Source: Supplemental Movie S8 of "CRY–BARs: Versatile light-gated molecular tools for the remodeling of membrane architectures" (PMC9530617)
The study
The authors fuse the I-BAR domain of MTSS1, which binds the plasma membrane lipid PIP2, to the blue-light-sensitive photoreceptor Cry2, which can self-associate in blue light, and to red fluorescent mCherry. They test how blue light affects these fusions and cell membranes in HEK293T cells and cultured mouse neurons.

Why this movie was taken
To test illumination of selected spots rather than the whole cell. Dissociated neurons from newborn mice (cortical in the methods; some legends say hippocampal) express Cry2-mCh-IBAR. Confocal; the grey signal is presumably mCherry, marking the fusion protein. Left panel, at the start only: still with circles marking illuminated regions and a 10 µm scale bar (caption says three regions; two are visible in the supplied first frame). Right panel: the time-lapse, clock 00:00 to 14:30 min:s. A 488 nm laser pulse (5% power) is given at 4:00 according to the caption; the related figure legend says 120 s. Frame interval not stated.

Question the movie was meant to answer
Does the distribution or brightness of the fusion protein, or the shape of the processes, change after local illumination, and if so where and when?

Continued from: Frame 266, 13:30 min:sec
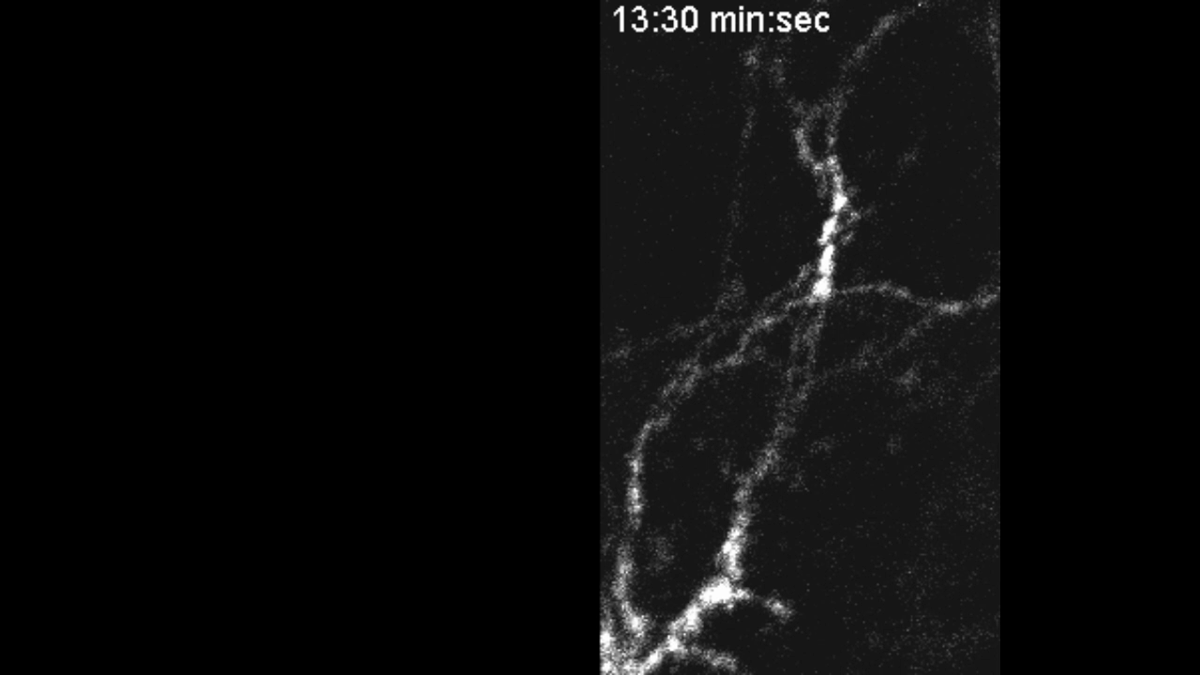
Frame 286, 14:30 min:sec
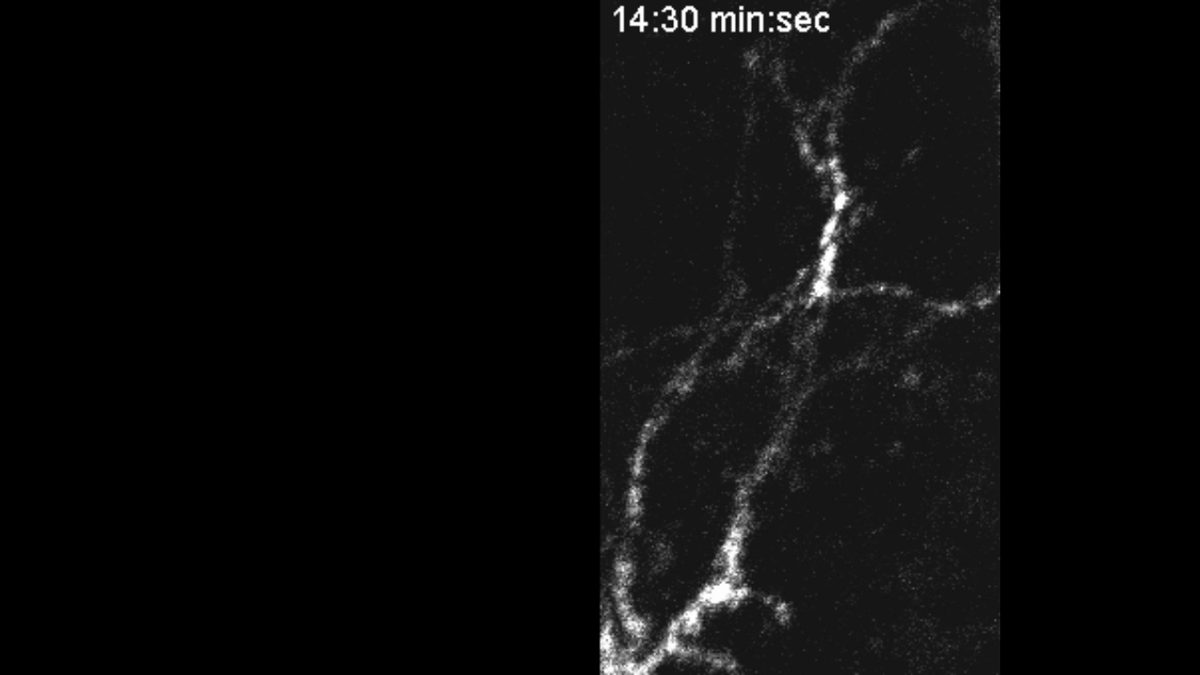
Both targets end the movie enriched in Cry2-mCh-IBAR 12 minutes after the light label, by about 28% in the upper and 61% in the lower. The neurite between them ends at about half its starting signal. The upper segments partly merge at 14:00 and look slender and slanted at 14:30, as closely apposed or twisted neurites might, though clusters along the membrane are not excluded. The fine processes beside the bright spot blur into one diagonal strand, which remains visible.

In the lower target, the side projection's neck dims again by 14:30 while its tip stays compact and bends downward. The fuller neck of 13:30–14:00 was therefore transient. The tip sits somewhat under 1 µm beyond its usual position before the pulse, too little to separate slight extension from bending. The patch at its base persists.

Overall, the fusion protein gathers in both lit regions from 03:00 and stays there, while adjoining unlit neurite is depleted. This is good evidence for local, light-driven trapping. The protrusions gain protein more clearly than length. One recording with disputed pulse timing and no unlit repeat still cannot exclude a lasting focal tilt.

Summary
In neurons carrying Cry2-mCh-IBAR, blue light should make Cry2 self-associate, gathering I-BAR domains that bind PIP2 and can bend membrane outward. Before the light label at 02:30, the fusion protein filled the neurites unevenly but steadily, with a bright spot in the upper target and a side projection in the lower one. From 03:00 it rose in both targets together. The upper reached about 20% above baseline by 04:30 and levelled off near 30%; the lower reached 28% by 04:30 and kept climbing to about 67% at 13:30. The neurite between them lost about a fifth of its signal by 03:00 and nearly half by 14:30, while the left-hand neurite stayed level. The upper protein shifted between streak, beads and slanted segments. In the lower target a patch formed at the base of the side projection, and the projection's tip became about three times brighter. Gain inside the circles with loss beside them fits light-driven trapping of mobile protein; bundling or a general focus change explains it poorly.

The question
The movie answers most of this. Distribution and brightness change in both visible targets within 30 seconds of the label: compare 02:00 with 03:00, 06:00 and 13:30. The change stops near the circles' borders, except at the lower edge of the lower target, where it continues out of the field. Onset at 03:00 fits a pulse between 02:00 and 02:30, not at 4:00. In the study's whole-process movie of the same fusion, puncta appear within about a minute of light, and its locally lit HEK293T cells also brighten at the targets. Shape changes are weak: processes bend, fine side processes beside the bright spot become more persistent from 12:30, and the lower projection's tip ends somewhat under 1 µm farther out, but unlit neurites remodel too. I see no convincing light-induced protrusion, nor the filopodial retraction the authors report in HEK293T cells. The third region cannot be located, and without an unlit or light-insensitive control a lasting focal tilt is not fully excluded.

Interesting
1. The enrichment lasts about 12 minutes after a single labelled pulse, and the lower target is still rising late. Small Cry2 aggregates come apart within 10 minutes in the dark, but large ones can last an hour (PMC5601944), so big or membrane-anchored assemblies may keep trapping protein. Confidence: high for persistence, moderate for trapping. Test with FRAP, an inert membrane marker and a light-insensitive Cry2 mutant.

2. The neurite between the targets dims as they brighten, with a change of sign at the lit border, and the total lost outside is of the same order as the total gained inside. The lit regions probably drain mobile protein from it. The right-hand neurite also falls by about 40%, perhaps from drainage, bleaching or defocus. Confidence: high for dimming, moderate for drainage. Test with z-stacks, a second-colour volume marker and photoactivated tracer between the targets.

3. A thin process at the lower edge of the lower target nearly triples in signal, starting around the label, but its tip hardly advances. It is probably filling with protein rather than growing, and a third lit region beyond the field could contribute. Confidence: high for the gain, low for its cause. Test with z-stacks, membrane and actin markers, and repeated pulses against unlit controls.

